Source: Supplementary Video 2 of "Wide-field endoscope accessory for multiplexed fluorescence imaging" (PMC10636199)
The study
The authors build a thin, flexible fibre-coupled accessory that fits the working channel of a medical endoscope. A tiny scan mirror sweeps laser beams over the tissue in a Lissajous pattern, and fluorescence is collected in three colour channels. They test it in living, anaesthetised CPC;Apc mice, which are engineered to develop colonic adenomas spontaneously.

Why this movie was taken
It is the single-channel view at 660 nm excitation; companion videos show 488 nm, 785 nm and the merge. Three labelled peptides were sprayed on prolapsed rectum, covering an adenoma (about 4 mm) and adjacent normal mucosa, left 10 min, then unbound peptide was rinsed off. Green is a pseudo-colour for QRH*-Cy5, a peptide that binds EGFR. Single panel, 400 by 400 pixels, collected at 10 frames per second, working distance 10 mm; brightness adjusted and median filtered. The measured field at this distance is about 10.4 by 8.4 mm. Scale bar length is not stated; no clock is printed. Breathing and gut movements can shift the tissue.

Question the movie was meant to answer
How is the EGFR peptide signal distributed over the mucosa in live video?

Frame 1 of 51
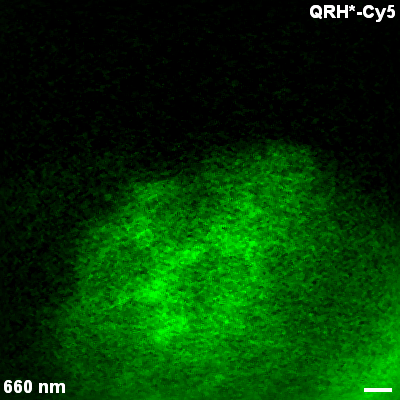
The tissue is living rectal mucosa, a single epithelial layer folded into crypts, where stem cells at the base normally supply cells that migrate up, differentiate and are shed. EGFR helps drive this renewal: ligands such as EGF activate it, mainly on basolateral membranes, and it signals growth and survival through the MAPK and PI3K pathways. In CPC;Apc mice, loss of Apc lets β-catenin accumulate, so crypt cells keep dividing and build adenomas. In earlier endomicroscopy of these mice, the same peptide coupled to a related dye and injected systemically marked the surface of dysplastic colonocytes and stained normal crypts only minimally [PMC5118792]. QRH*-Cy5 tests whether that difference can be read from the surface of live tissue after a topical spray.

Ten minutes of binding and a rinse are already over, so the mucosa starts with peptide retained. The signal fills a lobed, dome-like mound several millimetres across, probably the adenoma given its size and raised outline, though this channel alone cannot prove it. Retention is uneven: brighter patches and ridges run through dimmer tissue, which may reflect local EGFR abundance, peptide access between crowded crypts, or peptide trapped in mucus and grooves. Weaker signal surrounds the mound, as expected if normal epithelium also carries some EGFR, while a separate bright area beyond the mound's dim flank could be another fold or lesion. Surface tilt and distance also affect brightness, so intensity is not a direct receptor count. Individual crypts are not resolved.

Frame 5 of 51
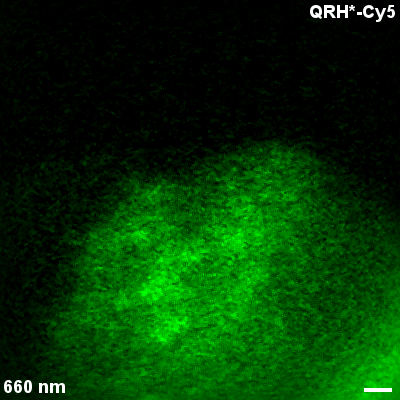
The mucosa holds its bound peptide in an unchanged pattern over these 0.4 s. The same bright patches on the mound, the dimmer cleft between its two upper lobes and the bright neighbouring area all persist, so the uneven retention belongs to the tissue surface rather than to chance fluctuation in one frame. The finer mottling does not repeat from frame to frame, so it is mostly detection noise and should not be read as crypts or cells.

Such stability is expected: in other cells, activated EGFR is internalised over minutes, and crypt renewal takes days, so neither could redistribute the signal this quickly. The whole field does dim by about 5%, but mound, flank and neighbouring area fade alike while the other two peptides stay steady in the companion views. That fits a fluctuation in this channel's illumination or detection better than peptide leaving EGFR. Freely flowing unbound peptide becomes a less likely source of the pattern, but peptide held in mucus or grooves would look just as steady, so receptor binding is still not proven. The mound stays in place to within a few hundredths of a millimetre, so no breath or gut contraction is evident here.

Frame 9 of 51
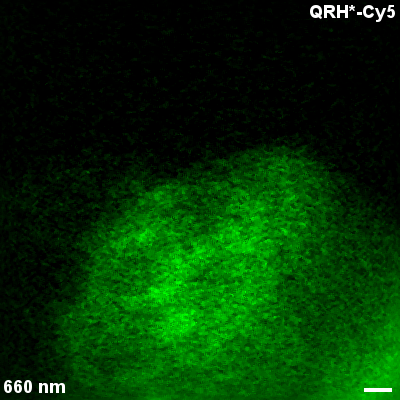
The mound is nudged bodily while it keeps its bound peptide. It lies still for 0.2 s, then moves toward the side of the neighbouring bright area over the last two tenths of a second. The two lower patches go about 0.1 mm in the first step and reach about 0.2 mm in the second; the spot on the upper left lobe and the upper right lobe go roughly half as far. Epithelial cells cannot migrate that far so fast, and receptor trafficking would not carry separate patches in the same direction, so the cause is mechanical. The companion views of the other two peptides show the same nudge in the same frames. The start of a breath or a contraction of rectal smooth muscle would fit, since either could tilt or shear the soft prolapsed tissue, but movement of the probe could look the same, and one shift cannot separate them.

The patches keep their order and roughly their relative brightness as they move, as expected for peptide retained on or in the mucosa. The mound dims by about 6% as it moves, and all three peptides dim together, so tilt or distance is likelier than peptide loss. This does not separate receptor-bound peptide from peptide caught in adherent mucus, which would move with the tissue too.

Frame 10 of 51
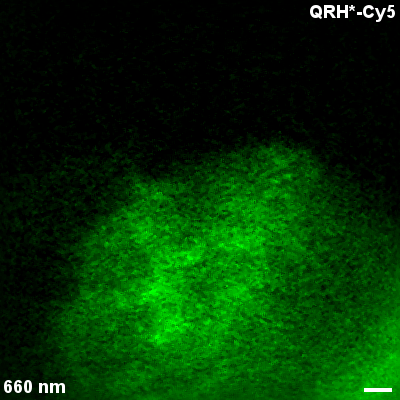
The mound swings back away from the neighbouring bright area within a tenth of a second, so the tissue recoiled after the previous nudge. The lower patches return by about 0.2 mm, the patch beside the upper cleft and the upper left spot by roughly 0.1 mm, and nearly all stop within a few hundredths of a millimetre of where they lay before the nudge. In the companion views the neighbouring area also slips back by about 0.1 mm, so more than the mound is moving. The lower mucosa travels about twice as far as the upper lobes, which suggests that soft tissue is sheared or tilted and then springs back elastically.

The quick reversal fits a breath better than a contraction of rectal smooth muscle, which I raised earlier: such contractions usually develop and relax over seconds. Anaesthetised mice often take brief breaths separated by pauses, so a repeat at regular intervals would support this; probe movement remains possible. The retained peptide stays on the same broad patches, with no sign of washout. The tissue is back in place but still about 8% dimmer than at the start, across mound and neighbouring area alike. The other peptides have already recovered their brightness, so most of this residue is probably a fluctuation of this channel rather than tilt or altered EGFR binding.

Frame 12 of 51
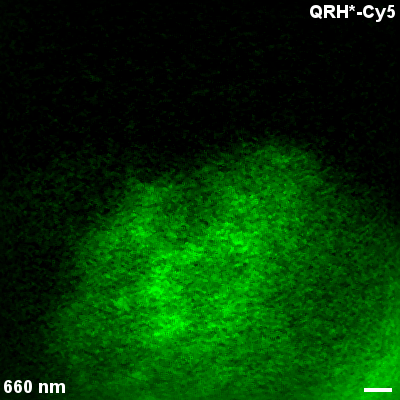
The mound comes to rest after its recoil, with its retained peptide on the same broad patches. Over these 0.2 s the lower patches and those flanking the upper cleft stay in place to within about 0.05 mm, with no shared direction. The nudge and return therefore occupied roughly 0.2 to 0.3 s and were followed by at least a brief quiet phase. That fits soft tissue displaced and released by a single short breath, and gives little sign of a sustained contraction of rectal smooth muscle. A bump of the probe would look similar, and only a regular repeat would favour breathing.

The patch beside the cleft brightens slightly, but the ridge, the flank and the neighbouring area all brighten by a similar 4 to 6%, so this channel as a whole is recovering and no new EGFR binding need be inferred. The lower ridge looks more broken only through noise between frames. The pattern's survival through the movement does support peptide held by the mucosa or its adherent mucus, rather than loose fluid.

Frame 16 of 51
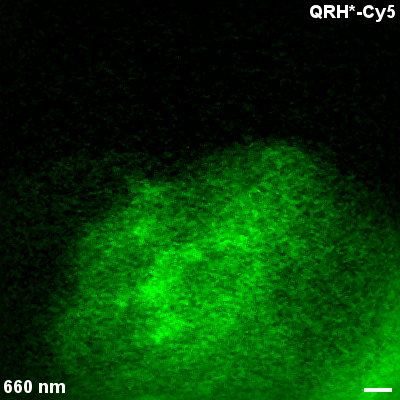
The mound stays at rest and keeps its bound peptide over these 0.4 s. Its patches hold their places to within about 0.05 mm, so no second nudge has come in the 0.8 s since the first began. If breathing caused that nudge, this mouse breathes slower than about 75 times a minute, which is plausible under anaesthesia: volatile anaesthetics slow breathing in mice at higher concentrations [PMC8493718]. The pause therefore neither confirms breathing nor excludes a single bump of the probe.

With the tissue still, one feature of the retention recurs: the two lower patches and the patch beside the cleft form a bent ridge, joined by a narrow bridge and partly enclosing dimmer mucosa. Such a ridge could mark a fold of crowded adenoma crypts tilted toward the probe, or locally higher EGFR; this channel cannot separate them. The gap between the lower patches sharpens and blurs between frames through noise, so it is not peptide moving. The signal has returned to its starting level, so neither peptide loss nor Cy5 bleaching is evident yet.

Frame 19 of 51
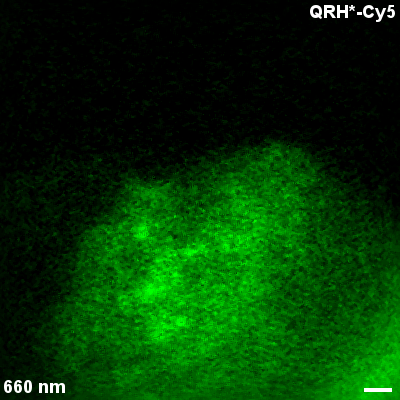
The mound stays at rest with its peptide held in place over these 0.3 s. The two lower patches, the bridge and the small spot on the upper left lobe keep their positions to within roughly 0.05 mm. No second nudge has come in the 1.1 s since the first began. If breathing caused that one, the mouse now breathes slower than about 55 times a minute. That is possible under deep anaesthesia, but the longer the pause lasts, the more a single disturbance, such as a bump of the probe, competes with breathing.

The patch beside the cleft looks dimmer in the last tenth of a second, but the mound as a whole and the neighbouring area dim by a similar 3 to 5%, and the patch keeps nearly the same brightness relative to its surroundings. The other two peptides stay steady in the companion views. A fluctuation of this channel's illumination or detection explains this better than peptide unbinding, bleaching or tilt. EGFR binding itself shows no visible change.

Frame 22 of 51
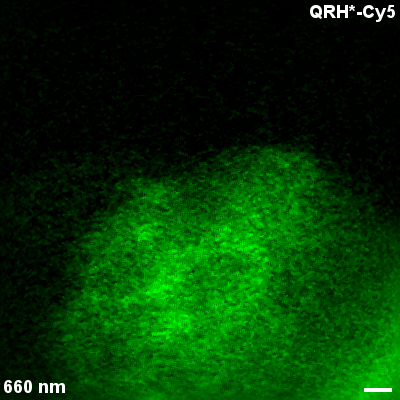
The mound starts a second nudge. After two quiet tenths of a second, its two lower patches move about 0.15 mm toward the side of the neighbouring bright area in the last tenth, while the spot on the upper left lobe moves only about 0.06 mm. This matches the first step of the first nudge in direction, size and in moving the lower mound more. If both are breaths, 1.4 s apart, the mouse is breathing about 43 times a minute, which is plausible under deep anaesthesia. Rhythmic colonic smooth muscle is a poorer match, since its pacemaker cells fire near 15 times a minute in mouse colon [PMC7806270]. That shifts the balance back toward breathing over a single bump, but a quick recoil is needed to confirm it.

The bent ridge looks broader and blurrier, probably because the tissue moved during the scan rather than because peptide spread. The mound dims slightly as it moves, as it did in the first nudge, and the other two peptides dim with it. Nothing here points to altered EGFR binding.

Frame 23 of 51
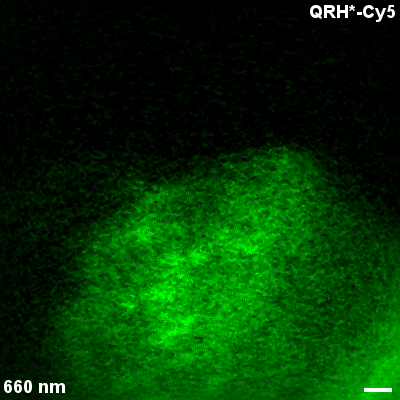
The mound is still being pushed. Its two lower patches and the bridge keep the sideways displacement of a tenth of a second ago, add a little to it, and shift about 0.1 mm toward the mound's near edge. The bright patch beside the cleft follows by about 0.1 mm, while the upper left spot barely moves, so the upper mucosa takes part unevenly. That fits soft tissue sheared or tilted by an outside push. The first nudge also built up over two tenths of a second before it reversed, so this hold does not yet distinguish the two: a breath remains a good fit, while the start of slower smooth-muscle movement or a shift of the probe would have to hold the tissue for longer.

The patches are distinct again after their brief blur, which supports motion or noise rather than peptide spreading. A small spot beside the lower ridge stands out and has moved with it, so it may be a fixed site of retained peptide. EGFR binding shows no clear change.

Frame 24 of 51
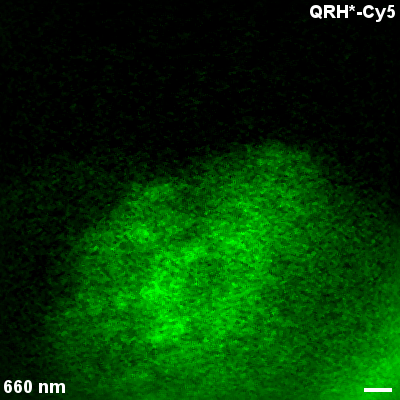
The mound recoils, completing a second nudge-and-return. Its two lower patches move back about 0.2 mm, away from the neighbouring bright area, and regain their resting arrangement as they did after the first recoil. The bridge and the patch beside the cleft follow by about 0.1 mm and the upper left spot by less. In the companion views the neighbouring area also slips back, so the pull reaches beyond the mound.

The pushes began 1.4 s apart and the recoils also fall 1.4 s apart, about 43 per minute. Both pushes lasted two tenths of a second and then reversed within one. This repeat in timing, direction and shape now favours breathing over a single bump or a lasting probe shift, and slower smooth-muscle movement becomes less likely. Two cycles still cannot establish a rhythm.

The small spot beside the lower ridge persists and travels back with it, so it is probably real retained peptide rather than flicker. The mound brightens by about 4% as it returns, and the other peptides brighten too, so less tilt or distance explains this better than altered EGFR binding.

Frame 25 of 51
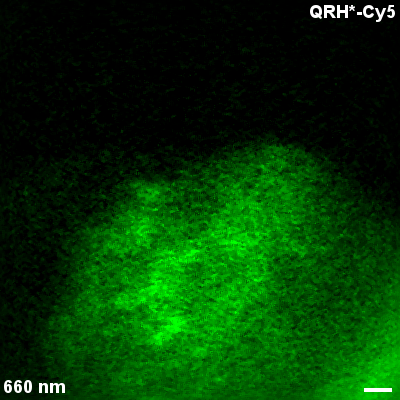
The mound has settled after its second recoil, with the bound peptide still on the same ridge. Over this tenth of a second its lower patches and the bridge stay in place to within about 0.05 mm, so the tissue neither rebounds nor starts another push. Soft mucosa released by a brief breath would come to rest this way, as it did after the first recoil; a sustained smooth-muscle contraction would more likely have kept it displaced. If breathing sets the pace, the next nudge should begin about 1.1 s from now.

The lowest patch looks more compact while the one above it spreads into a softer band, but their average brightness hardly changes relative to the mound. These outlines reflect noise rather than peptide moving between patches, and they give no sign of altered EGFR binding.

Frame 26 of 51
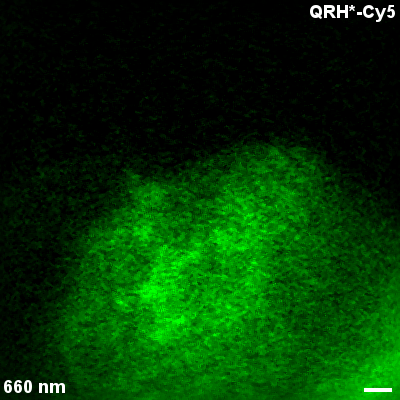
The mound stays at rest, keeping its bound peptide on the same bent ridge. Over this tenth of a second the bridge and the lower patches shift by no more than about 0.05 mm without a shared direction, so the tissue has finished settling after the second recoil. A quiet phase after each brief push fits a pause between breaths, though only a third nudge, about 1.0 s from now, would properly test that rhythm.

The lowest patch softens again while the one above it becomes more compact, undoing the opposite change of a moment ago. Bound peptide would not plausibly swap between patches and back so quickly, so this supports noise. The small spot beside the ridge separates from the band again, which strengthens the case for a fixed site of retained peptide, whether on EGFR or in mucus. EGFR binding shows no visible change.

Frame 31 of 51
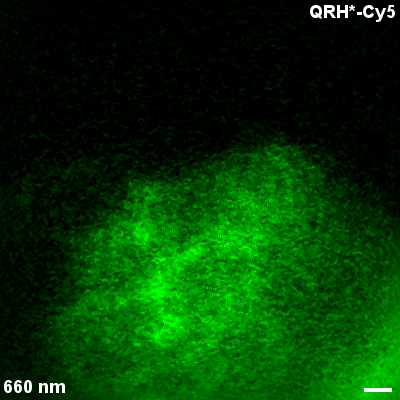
The mound stays at rest between pushes, with its bound peptide on the same bent ridge. Over these 0.5 s the lower patches, the bridge and the upper left spot hold their places to within about 0.05 mm, so there is no third nudge 0.7 s after the second recoil. The earlier quiet phase lasted longer, so this pause still fits slow breathing under anaesthesia. It does not yet test the rhythm, because the next push would be due only in about 0.5 s.

The small spot beside the ridge seems to nearly vanish and return, and the bridge to dim and then join the patch beside the cleft. Both keep nearly constant average brightness relative to the mound, so only the mottled noise over them is changing. They are weak but fixed sites of retained peptide, and nothing is binding or leaving EGFR visibly. The steady overall pattern again shows no obvious washout or bleaching.

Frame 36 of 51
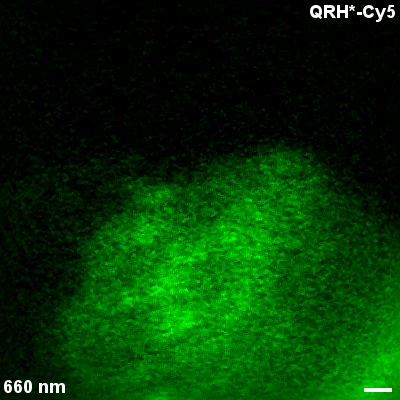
The mound makes a third nudge exactly when the breathing rhythm predicted it. It rests for four tenths of a second. In the last tenth its two lower patches move about 0.25 mm toward the side of the neighbouring bright area, while the upper left spot moves about 0.15 mm and the patch beside the cleft less. The direction and the larger shift of the lower mound match the first two nudges, but this time the full displacement appears within one frame, as expected if the frame caught the push slightly later. The onsets fall 1.4 and 1.4 s apart, about 43 per minute, so breathing becomes the leading explanation. The diaphragm probably raises abdominal pressure with each breath and pushes on the prolapsed rectum. A recoil in the next few frames would complete the cycle; rhythmic movement of the probe or support is not excluded.

The ridge, crisp just before the push, looks softer and dimmer during it, as at the second nudge. The mound loses about 7% of its signal, and the other two peptides dim by 6 to 10% at the same instant. Three peptides would not leave their receptors together in step with movement, so motion during the scan, tilt and distance are likelier causes.

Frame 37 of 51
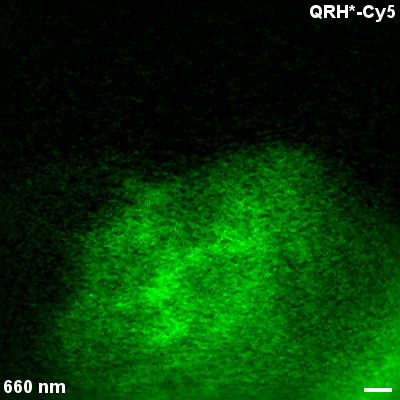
The mound recoils most of the way from its third push. Within a tenth of a second its lower patches swing about 0.2 mm, partly back away from the neighbouring bright area and partly toward the mound's near edge, but they remain roughly 0.1 mm from their resting place. The bridge and the upper left spot return less, and the patch beside the cleft has hardly come back. In the companion views the upper right lobe also stays displaced while the neighbouring area shifts back, so the lower mucosa, which was pushed farthest, is the first to spring back.

The earlier recoils each followed two pushed frames, so a partly returned frame here fits the same brief push caught at a slightly later moment. Three similar pushes at a 1.4 s interval strengthen the case for breathing, probably pressure from the diaphragm that is released as the animal exhales, although no respiratory trace excludes a rhythmic movement of the support.

The ridge regains most of its brightness as the tissue returns, and the other peptides recover with it. Peptide could not leave and rebind EGFR that fast, so this supports the earlier view that the dimming came from motion and tilt.

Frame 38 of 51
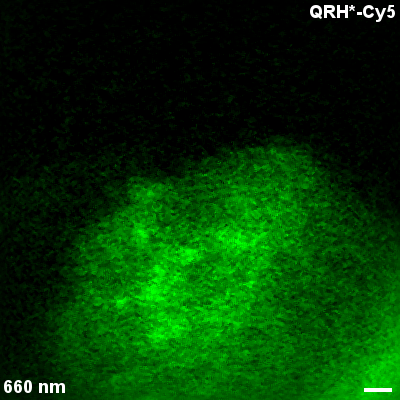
The mound completes its third recoil, holding its bound peptide on the same bent ridge. Over this tenth of a second the lower patches, the bridge and the upper left spot all move the remaining distance of roughly 0.1 mm away from the neighbouring bright area and reach their resting places. The tissue does not swing past them or start another push, which fits soft mucosa released into a pause between breaths. At this rhythm the next push should begin in about 1.2 s, just before the movie ends.

The bridge, the upper left spot and the small spot beside the ridge all stand out more clearly, probably because the tissue now moves less during the scan, although flicker contributes. The small spot's return to the same place after a third push supports a fixed site of retained peptide, on EGFR or in adherent mucus. Nothing indicates altered EGFR binding.

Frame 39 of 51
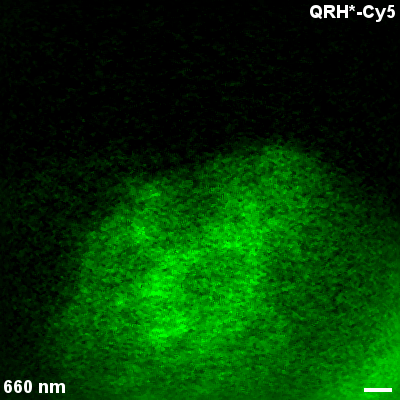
The mound stays at rest after its third recoil, keeping its bound peptide on the same bent ridge. Over this tenth of a second the lower patches and the upper left spot hold their places to within about 0.05 mm, so soft mucosa is probably lying in the pause between breaths. The next push would be due in about 1.1 s.

The bridge and the small spot beside the ridge look fainter again, within the flicker already seen. The patch beside the cleft continues as a band along the upper right lobe, with a faint limb running down the far side of the dimmer mucosa. This limb is not new: it has been about 15% brighter than the mucosa it encloses since the start, though noise hides it in single frames. The retained peptide therefore outlines an arch around the dimmer patch, probably the crest of a curved fold, and no fresh EGFR binding is needed to explain it. The companion views of the other two peptides show the same limb, which also favours tissue relief or shared peptide access over EGFR alone.

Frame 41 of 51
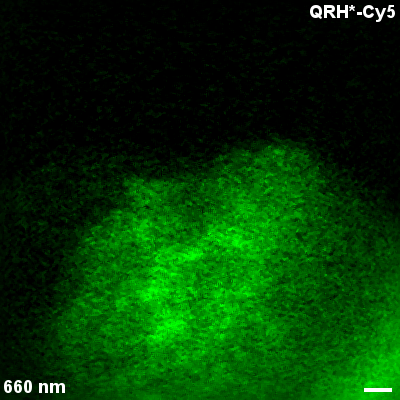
The mound stays in the pause between pushes, with its bound peptide on the same bent ridge. Over these 0.2 s the lower patches and the patch beside the cleft hold their places to within about 0.05 mm, as in the quiet phases after the earlier recoils. If breathing sets the rhythm, the next push is due in about 0.9 s.

The bridge stands out in both new frames and nearly joins the ridge to the patch beside the cleft, so it is a real site of retained peptide whose outline still flickers. The faint limb on the far side of the dimmer mucosa loses its crisp outline in the mottling, but its average brightness stays about 15% above the mucosa it encloses, so the arch-shaped fold persists and only the noise over it has changed. The upper left spot also softens, but nothing suggests that EGFR binding has changed or that peptide is washing away.

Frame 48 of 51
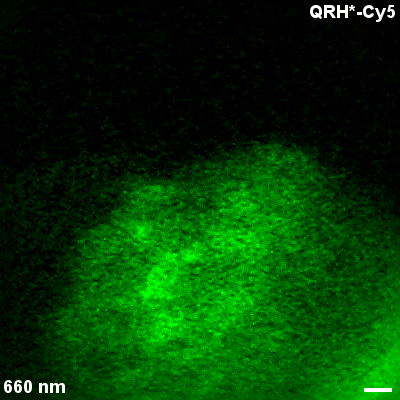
The mound stays in its pause between pushes, keeping its bound peptide on the same bent ridge. Over these 0.7 s it shows no shared shift: small wobbles of individual patches are not matched in the companion views, where the tissue stays put to within a few hundredths of a millimetre. The mound has now rested for 1.0 s since it finished its third recoil, and each earlier pause lasted 1.1 to 1.2 s, so the stillness fits slow breathing. It would also fit a rhythmic support movement. The next push is due in about 0.2 s.

The bridge returns in the same place throughout, which strengthens it as a fixed site of retained peptide, on EGFR or in adherent mucus. The small spot beside the ridge also recurs in place, though noise nearly hides it in single frames. The patch beside the cleft alternates between compact and diffuse, and the lowest patch ends softer; both match earlier flicker and give no evidence of peptide unbinding, bleaching or changing EGFR abundance.

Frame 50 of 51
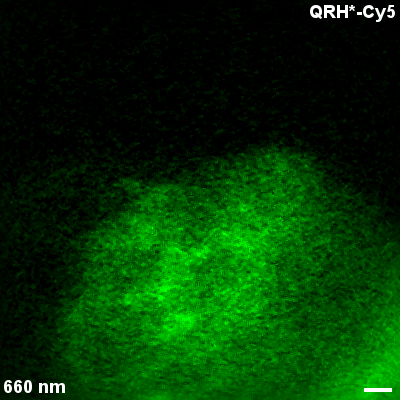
The mound begins a fourth nudge, on time. It rests for the first tenth of a second. In the last tenth its two lower patches move about 0.25 to 0.3 mm toward the side of the neighbouring bright area, and its outer margin draws in the same way by a little less, while the upper left spot moves only about half as far. Onsets now fall 1.4, 1.4 and 1.4 s apart, about 43 per minute. Such regularity makes breathing the most likely driver, probably abdominal pressure pushing on the prolapsed rectum, although a rhythmic movement of the support would keep the same time. The recoil has not been seen yet.

The ridge again dims and softens as the tissue moves, the whole mound losing about 7%, and the other two peptides dim by 7 to 11% with it. Motion, tilt and distance explain this better than peptide leaving EGFR. The small spot beside the ridge shifts about 0.25 mm with it, which supports peptide held on the mucosa or in adherent mucus. Across four pushes the broad pattern has survived without visible washout.

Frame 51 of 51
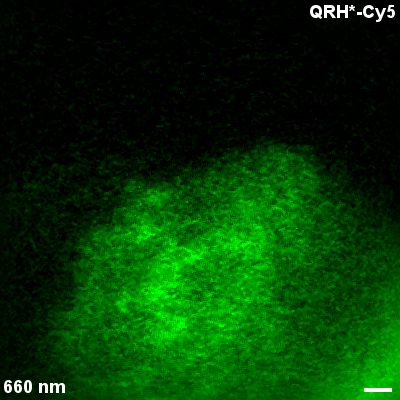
The mound recoils most of the way from its fourth push as the movie ends. Within a tenth of a second its lower patches and the small spot beside the ridge move about 0.2 mm back away from the neighbouring bright area. The bridge follows by a little less, while the upper left spot barely moves. The tissue still lies about 0.05 to 0.1 mm from rest, as it did one frame after the third push, so settling is not seen this time. The pushes keep a 1.4 s beat, so slow breathing under anaesthesia remains the best explanation, probably through abdominal pressure released as the animal exhales. Without a respiratory trace, rhythmic movement of the support is not excluded.

The ridge brightens and rejoins the bridge as the tissue returns, again too fast for peptide to rebind EGFR. Over 5 s, the mucosa keeps one uneven pattern, strongest along the bent ridge and in the neighbouring area, without washout or bleaching. That shows firmly retained peptide moving with the tissue; whether it marks raised EGFR in adenoma crypts would need a non-binding control peptide, histology and correction for distance and tilt.

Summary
Rectal crypts renew their epithelium partly through EGFR signalling. In CPC;Apc mice, Apc loss stabilises β-catenin and drives adenoma growth; in earlier work on these mice, QRH* marked dysplastic colonocytes and stained normal crypts only minimally [PMC5118792]. QRH*-Cy5 bound before the movie, so the mucosa starts with rinsed, retained peptide. Over 5.0 s it keeps one uneven pattern: a lobed mound, probably the adenoma, carries a bent bright ridge that continues as a fainter limb into an arch around dimmer mucosa, and a neighbouring area is also bright. The signal ends at its starting level, without washout or bleaching; field-wide dips of about 5% early on are not shared by the other two peptides and probably come from this channel's illumination or detection.

The mechanical state does change. The lower mound is pushed toward the side of the neighbouring area from about 0.7, 2.1, 3.5 and 4.9 s, each time by about 0.2 to 0.3 mm for roughly 0.2 s, and springs back; only the last return is cut short by the end of the movie. The pushes repeat every 1.4 s, about 43 per minute, and appear in the same frames in the companion views. The rhythm best fits slow breathing under anaesthesia, probably acting through abdominal pressure. Colonic pacemaker cells fire nearer 15 times a minute [PMC7806270], so smooth muscle fits less well; rhythmic movement of the support is not excluded. The peptide travels with the tissue, so it is held on the mucosa or in adherent mucus.

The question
The movie answers this partly. Frames 1, 16, 25 and 41 show the same distribution: the strongest QRH*-Cy5 signal lies along the bent ridge, with strong signal beside the upper cleft and in the neighbouring area, intermediate signal over the rest of the mound and weak signal at its outer flanks. The broad pattern survives four pushes (frames 8–10, 22–24, 36–38 and 50–51), so it belongs to the tissue. Fine mottling changes between frames and is mostly noise. The mound dims by about 4 to 8% during each push, but all three peptides dim together, so this is tilt or distance rather than unbinding. The movie does not show that bright mucosa has more EGFR or is adenoma: tilt, distance, peptide access and mucus also affect the signal, and there is no control peptide, histology or outlined border here.

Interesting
First, the mound does not move as one block. The lower ridge goes about twice as far as the upper right lobe and the neighbouring area, in all three channels, so the tissue is probably squeezed or tilted against a less mobile side. The upper left spot also moves less in this channel, but the companion views show that lobe moving nearly as far as the ridge, so I am less sure of it. Tracking surface marks alongside a respiratory trace, then measuring stiffness, would test it.

Second, the arch and its bright patches may have different causes. The far limb appears with all three peptides, which favours a fold or shared peptide access. The ridge patches stand out most with QRH* (about 1.7 times the mound's mean, against 1.4 and 1.2 with the other two peptides), while the outer part of the upper right lobe favours the others. Tilt or distance alone should affect all three similarly, so part of the ridge signal may be specific to this peptide, perhaps uneven EGFR among adenoma crypts; dye, wavelength and display settings also differ. Registered EGFR staining and a scrambled Cy5 peptide would separate these.

Third, the neighbouring area is brighter than most of the mound, though below the ridge's peak. It is also bright with the other two peptides, though only near the mound's mean with the Prdx1 peptide. It could be a second lesion, normal mucosa binding peptide, or tissue closer to the probe. Confidence in any one is low. Re-imaging it centred at a fixed distance, followed by histology and β-catenin staining, would decide.

